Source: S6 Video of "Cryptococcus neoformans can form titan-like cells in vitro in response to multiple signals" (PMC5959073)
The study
The authors grow C. neoformans, an encapsulated pathogenic yeast, in different media and at different cell densities to test what influences the size of the cell body and capsule, and how yeast grown in these ways interact with macrophages.

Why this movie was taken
It is one of three movies of RAW264.7 mouse macrophage-like cells with yeast from different cultures. Here the yeast are of regular size (the paper gives 4-7 µm for cells grown in vitro), grown overnight in liquid Sabouraud, a rich medium. The methods describe adding the antibody 18B7, which binds the capsule, as an opsonin, and imaging at 37°C in 5% CO2. The exact strain is not stated for this movie (H99 or H99-GFP in these assays). Single transmitted-light panel, no fluorescent marker shown. The clock, top right, gives time since the start of the assay and runs from about 0.5 to 40.5 min; 81 frames, so about 30 s apart. Scale bar 50 µm. The caption mentions an arrow; none is evident in the first or last frame.

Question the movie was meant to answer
How do macrophages and Sabouraud-grown yeast interact over time, and are any yeast taken up?

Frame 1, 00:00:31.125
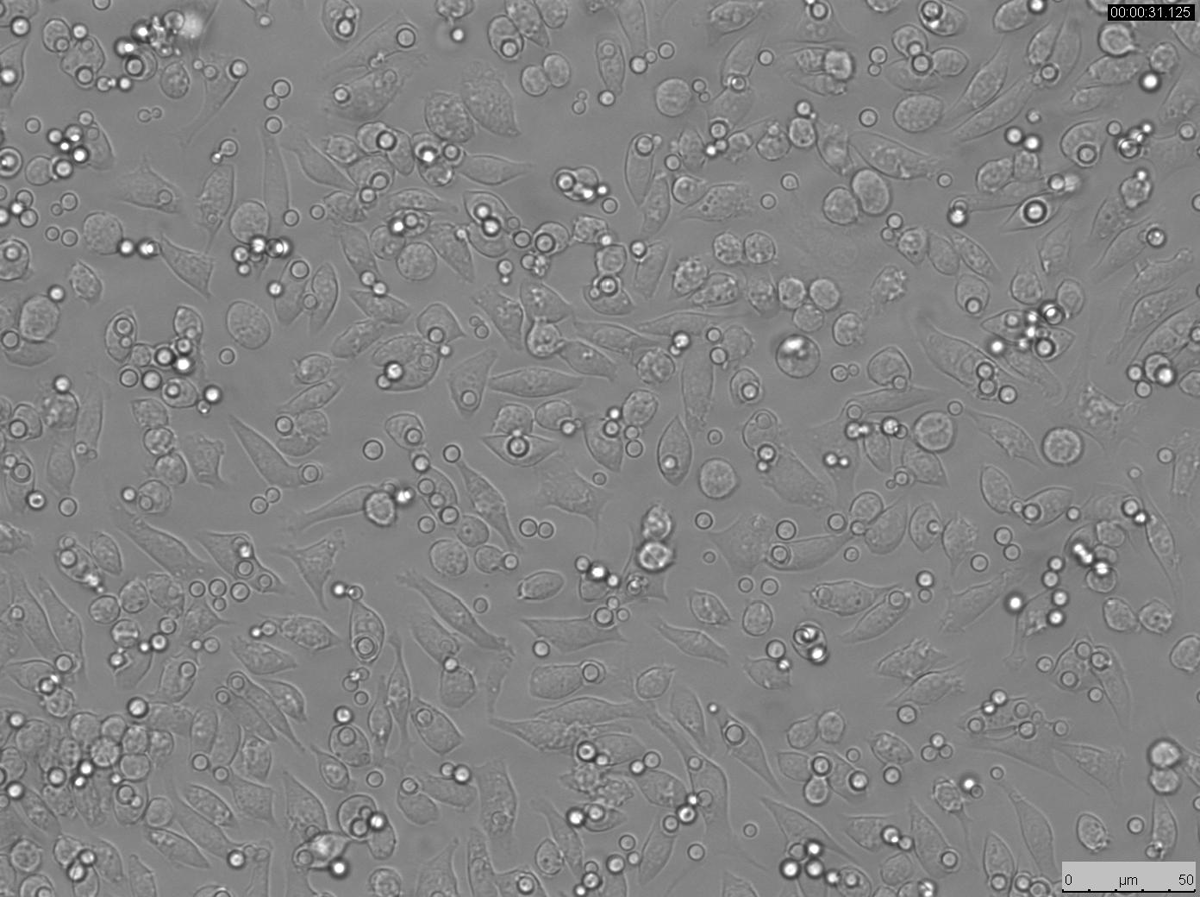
Two cell types meet here: RAW264.7 macrophages, some spread and spindle-shaped on the substrate and others rounded, and *Cryptococcus* yeast, the smaller, smooth, refractile spheres among them. The yeast's thick wall bends light strongly, whereas its hydrated polysaccharide capsule is nearly invisible without a stain. From other work, that capsule hides the wall from macrophage receptors and resists uptake. The antibody 18B7 binds the capsule's main polysaccharide, glucuronoxylomannan, and lets Fcγ receptors grip the yeast. Receptor clustering then drives actin to push membrane around the particle and close it into a phagosome. The experiment asks how readily this happens when the yeast are of ordinary size, well below the width of a macrophage.

The encounter is already under way. Many yeast touch macrophage margins, others lie free singly or in small clumps, and a few carry a smaller attached sphere, probably a bud. Several lie wholly within a macrophage's outline, including one near the tip of a spindle-shaped cell, so some may already be ingested. A single transmitted-light plane cannot separate a yeast inside from one resting on top, and the brightest yeast probably just sit at another height. Later frames can test this: an ingested yeast should travel with its host, and a new uptake should show membrane enclosing a yeast that began outside.

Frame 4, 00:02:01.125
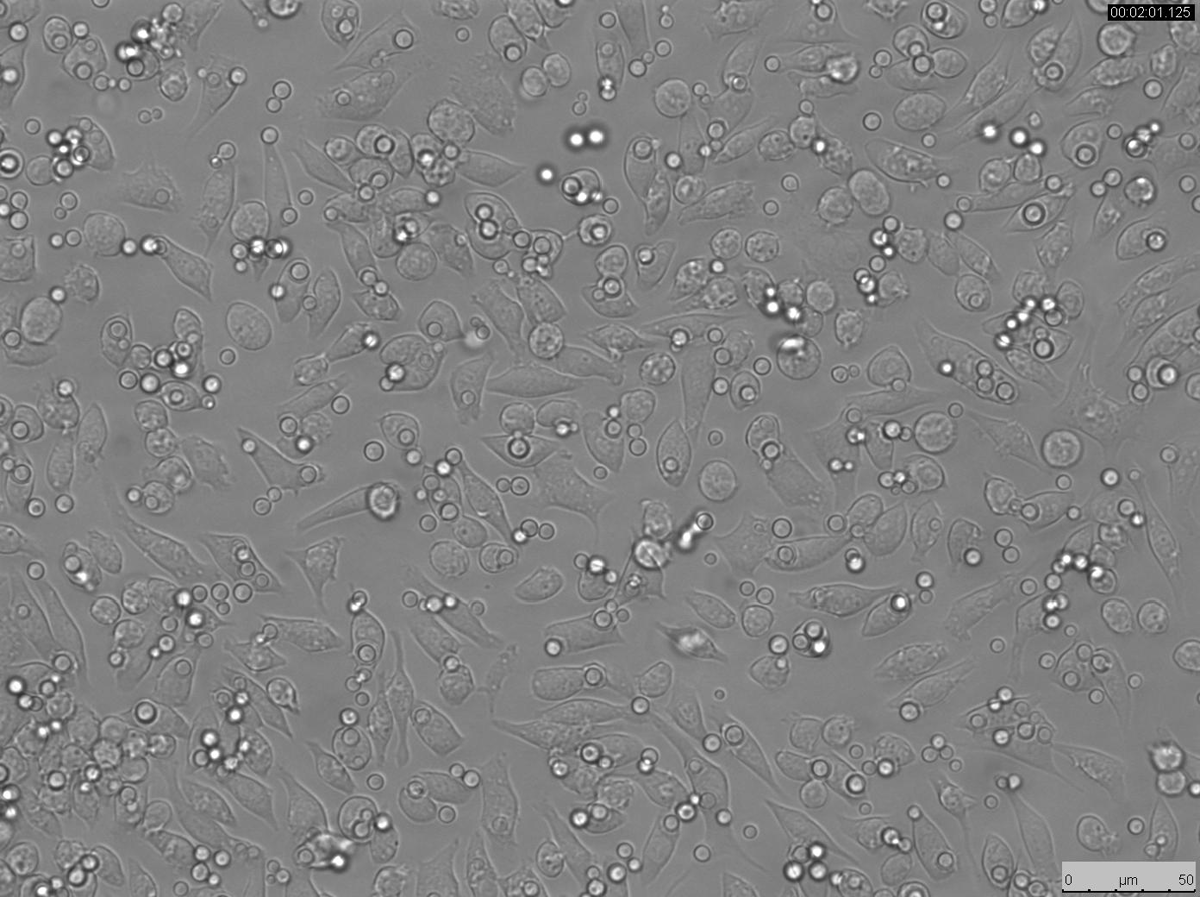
Yeast are still arriving from the medium, so this interval mainly adds contacts rather than clear ingestions. *Cryptococcus* has no motility of its own, and gravity and fluid drift probably carry it down. One free yeast in open space shifts sideways, dims from a bright sphere to a thin ring within about a minute, then stays put, as expected of a cell settling onto the substrate. This supports the earlier guess that the brightest yeast lie at a different height.

Some arrivals land on macrophages. One previously yeast-free, ragged-edged macrophage acquires a yeast at its margin by about 1.5 min and still holds it at 2 min, while its outline becomes more compact. Antibody-bridged Fcγ receptor binding could hold the yeast there, but 30 s of contact cannot distinguish that from simple resting. No membrane visibly closes around it. Elsewhere, most macrophages make only small edge and shape changes, and many yeast already within their outlines stay there; with so little host movement, that does not yet prove internalisation.

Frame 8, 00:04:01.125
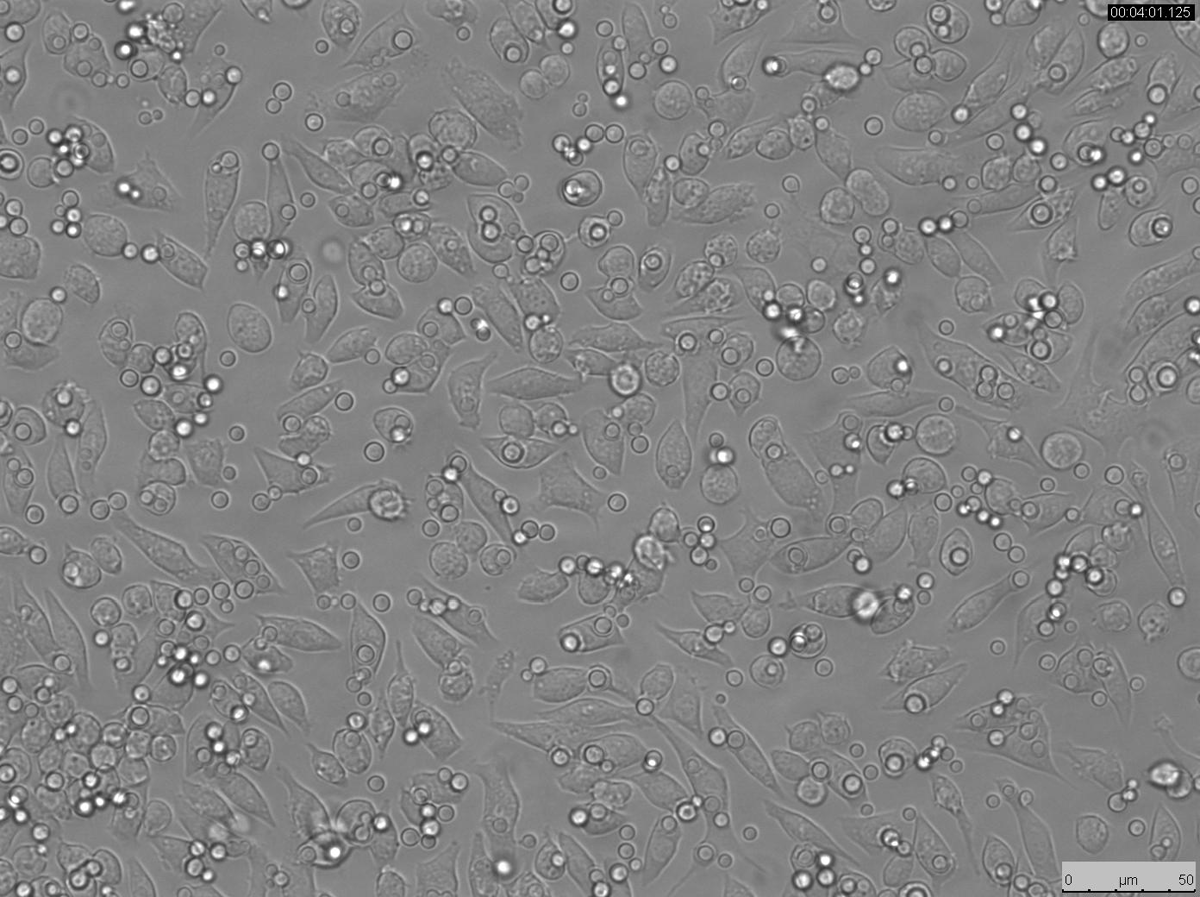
One macrophage now gives the clearest candidate for uptake so far. At 2 min a yeast sits at its lower margin, where the cell outline is interrupted. By 3 min the macrophage's edge runs right around the yeast and tapers to a point beyond it, and by 4 min the yeast still lies well inside a compact outline. This is the test set earlier, membrane enclosing a yeast that began at the edge. The roughly one-minute pace would suit Fcγ-receptor-driven actin extension around an antibody-coated capsule, although one focal plane cannot exclude the cell spreading beneath the yeast or prove phagosome closure.

Contact alone does not guarantee this: another yeast stays bright at a nearby macrophage's tip throughout without visible enclosure. Supply also continues, with fresh yeast landing on macrophages and a loose group appearing beside one by 4 min. Larger, textured round cells also appear in the field, probably loosely attached macrophages drifting down.

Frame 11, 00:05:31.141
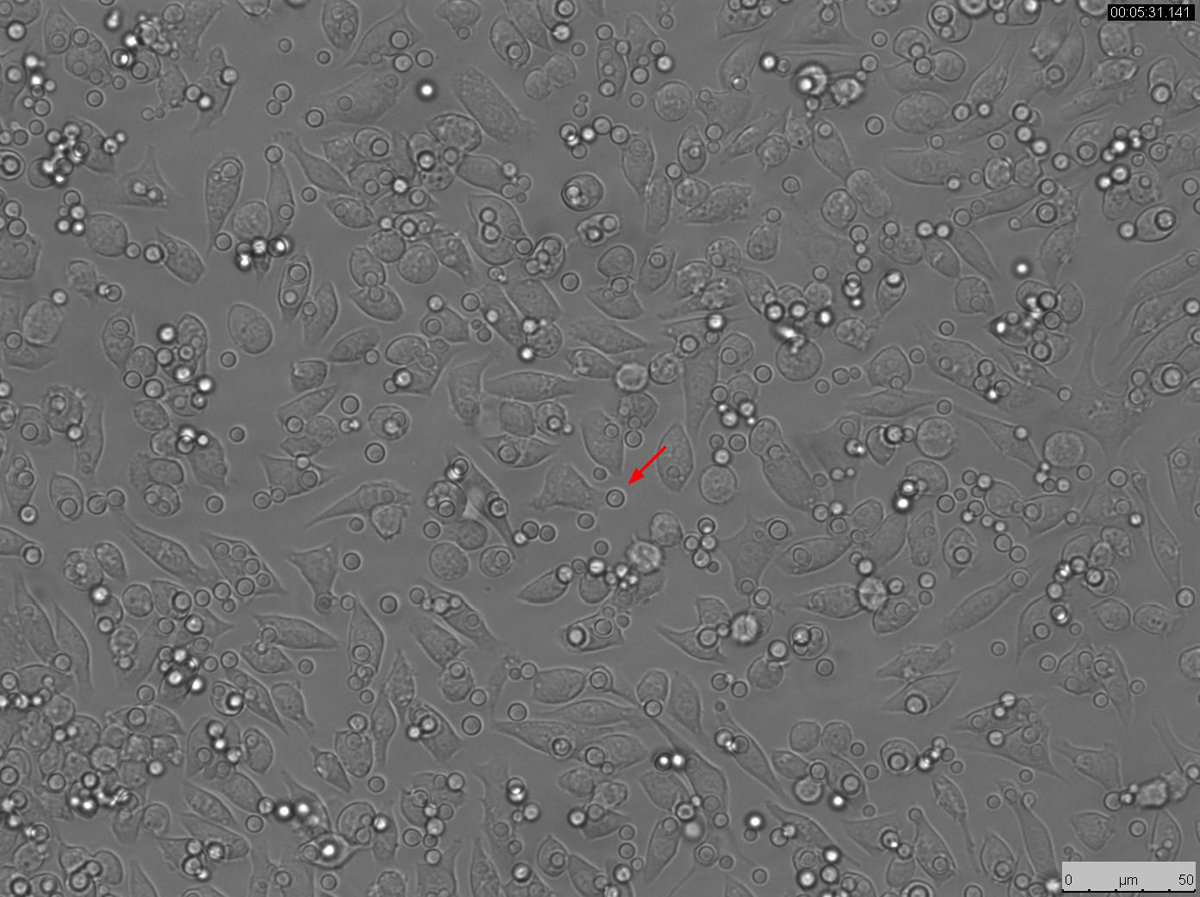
The authors' arrow now picks out a yeast lying free just beyond a spread, ragged-edged macrophage. The two have not visibly met: a clear gap remains and the yeast holds its place, although an unseen capsule extends beyond its visible rim. The macrophage's pointed edge on that side shifts only slightly, so reaching or pursuit is not yet shown. This makes a good test, because an immobile yeast this close can be taken only if the macrophage extends to it or fluid moves it.

A second candidate for uptake appears in a small elongated macrophage that already had one yeast within its outline. A neighbouring yeast sits astride its edge until about 4 min, then moves inward while the cell keeps its shape. By 5 to 5.5 min it lies some 4 to 5 µm nearer the first yeast, its glare has faded, and the outline runs outside both. Receptor-driven membrane advance along the antibody-coated capsule, followed by inward pulling, could do this, but closure remains unproven.

Yeast still settle, including a small clump that lands between 5 and 5.5 min.

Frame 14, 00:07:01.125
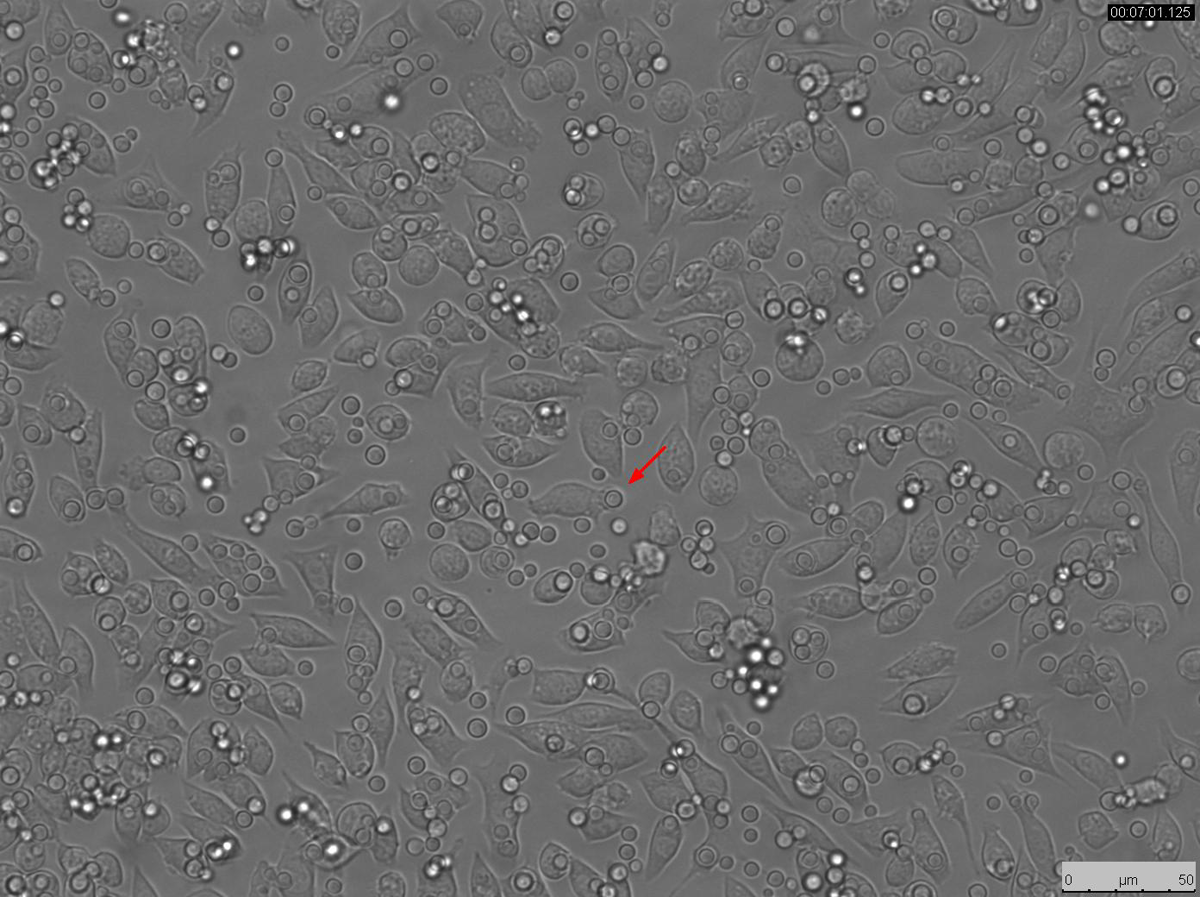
The macrophage beside the arrowed yeast closes the gap by its own movement, the outcome set up as a test earlier. The yeast barely moves, so fluid did not deliver it. Instead the macrophage pushes its near side forward by 6 min, touches the yeast's rim by about 6.5 min, and by 7 min has drawn out from a ragged triangle into a longer cell with the yeast at its leading end. Actin polymerisation probably drives this protrusion, and the antibody-coated capsule, reaching past the visible rim, may have engaged Fcγ receptors before the two outlines met. Directed sensing and chance extension would look alike here. Another yeast close to the same cell's lower side stays outside, and the arrowed one is not yet visibly enclosed, so this is capture at most.

Yeast supply continues: a loose group of about eight arrives beside a rounded macrophage between 6.5 and 7 min, still bright and probably not fully settled.

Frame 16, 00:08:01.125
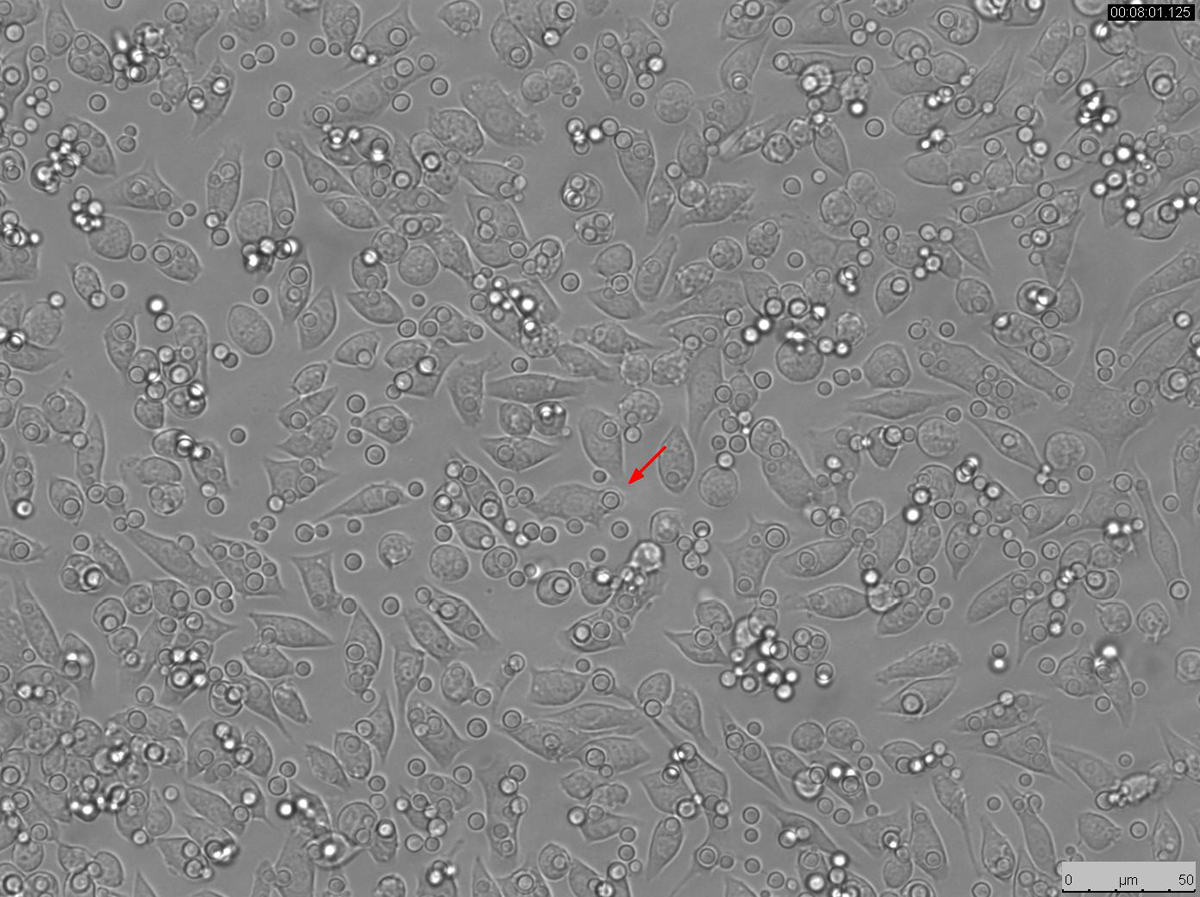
The arrowed macrophage has moved from touching its yeast to apparently growing around it. At 7 min the yeast sat at the tip of the extended cell. By 8 min the cell's front is broader and more ragged, and a faint edge runs past the far side of the yeast, which has moved little more than 1 µm. The macrophage is therefore still doing most of the work, probably as antibody-engaged Fcγ receptors drive actin-rich membrane along the capsule. The cell could equally be spreading beneath or over the yeast, so this is a probable early engulfment and not a completed phagosome.

The same cell is also handling the yeast at its lower side, which has slid about 2.5 µm backward along the margin since 7 min and now nests against it. Backward flow of cortical actin could carry a receptor-bound yeast this way, so this is probably binding and not just proximity. A third yeast, newly landed just below the front, dims from a bright sphere to a thin ring by 7.5 min and stays outside with a clear gap.

The loose group that arrived earlier spreads out and partly dims, as expected if it is settling. New yeast also reach macrophages elsewhere, so opportunities for contact keep rising, independently of uptake.

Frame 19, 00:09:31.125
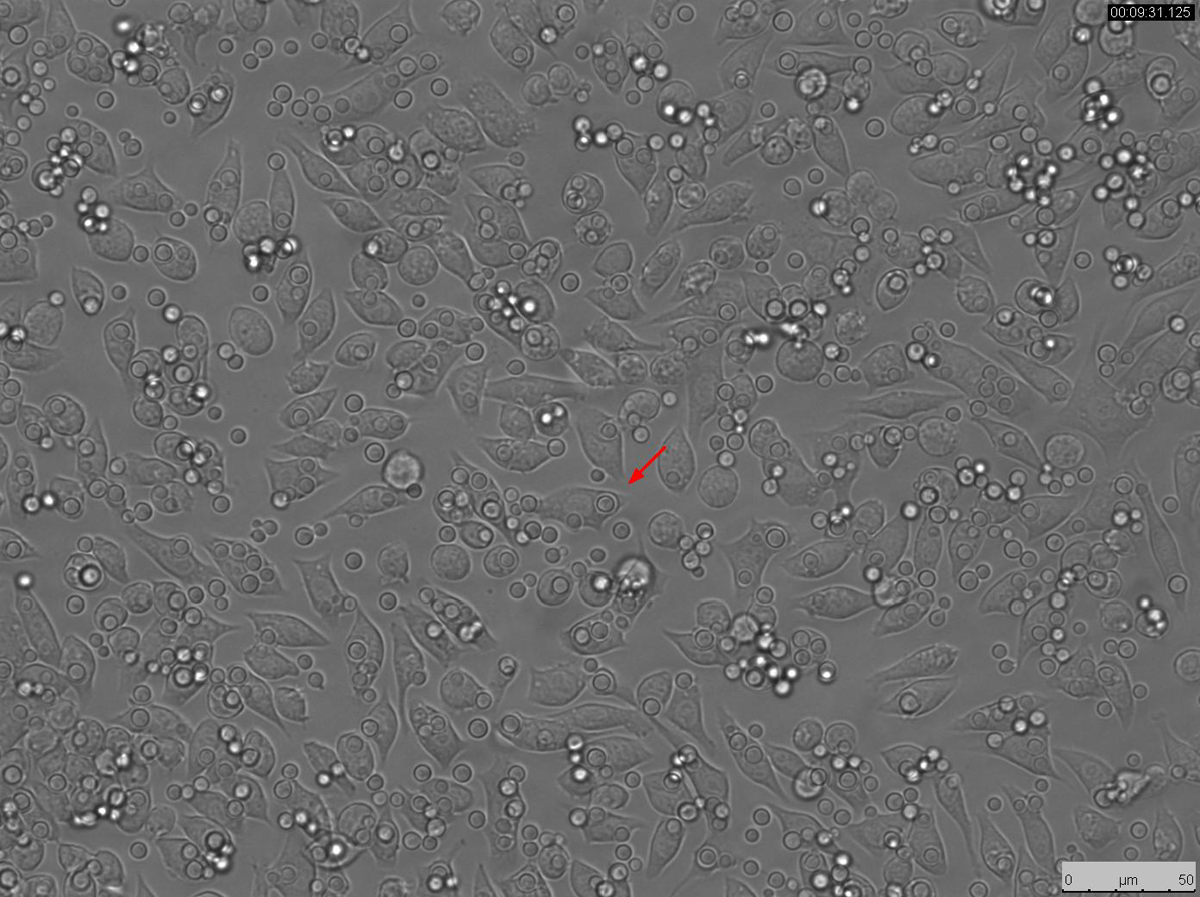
The arrowed macrophage strengthens the case for engulfment. Its ragged front of 8 min smooths into a continuous edge passing beyond the yeast, which by 9 to 9.5 min lies within the cell's blunt end, ringed by a second concentric rim. The yeast has also begun to move: it sits 3 to 4 µm further toward the cell body than at first contact, while a free yeast just below has not moved. This fits actin-driven membrane advancing along the antibody-coated capsule, then pulling it in, roughly 2 to 3 min after visible contact. Without a view in depth, phagosome closure remains unproven.

The same macrophage takes a second yeast almost simultaneously. The one nested against its lower margin straddles the edge at 9 min, and by 9.5 min the outline passes on its outer side. One cell can evidently run two engulfments at separate sites, each at its own contact, while the unattached yeast below the front stays outside.

A large blurred object appears beside this group at 9 min and resolves by 9.5 min into a textured round cell, supporting the guess that loosely attached macrophages also settle. Another loose yeast group lands on macrophages in the upper right by 9 min.

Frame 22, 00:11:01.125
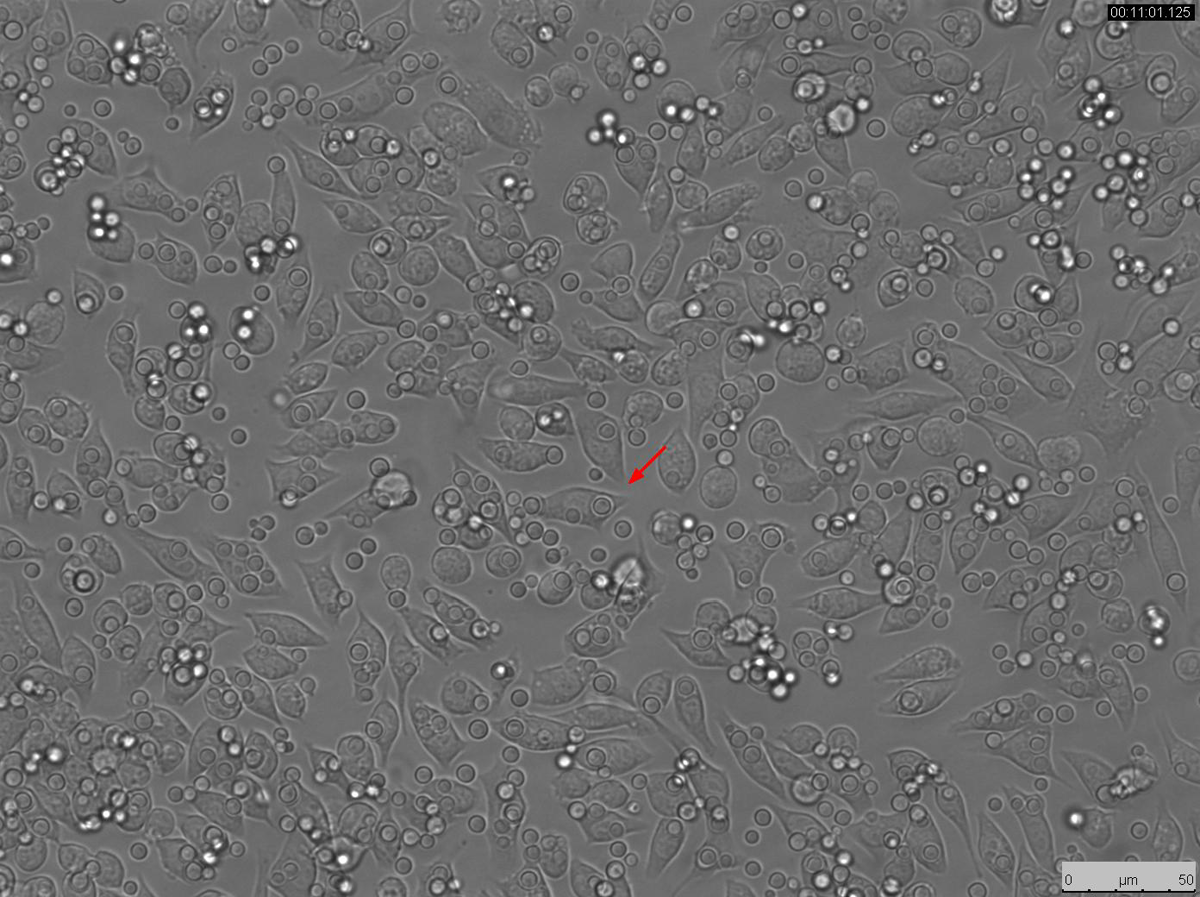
The arrowed macrophage is drawing both of its yeast inward. The first now lies about 5 µm from where it was touched, with ragged, pointed margin projecting beyond it. The second, taken at the lower edge, has moved 2 to 3 µm deeper since 9 min and is now clear of the margin. The unattached yeast just below has hardly moved, so field drift cannot explain this. Actomyosin pulling or backward actin flow after engulfment would suit the slow, steady pace. It strengthens the case for uptake, although a yeast dragged on the surface could move similarly. At the cell's opposite end, the tip now presses against a third yeast.

Elsewhere, delivery continues. An oval macrophage with no obvious yeast at 9.5 min has two bright yeast on it by 10.5 min and keeps them at 11 min. Their brightness suggests they are resting above it, so this is contact rather than ingestion. A yeast landing in open space at 10 min dims to a thin ring within 30 s, again marking settling. Another large textured round cell appears in the upper right by 11 min, probably another loosely attached macrophage settling.

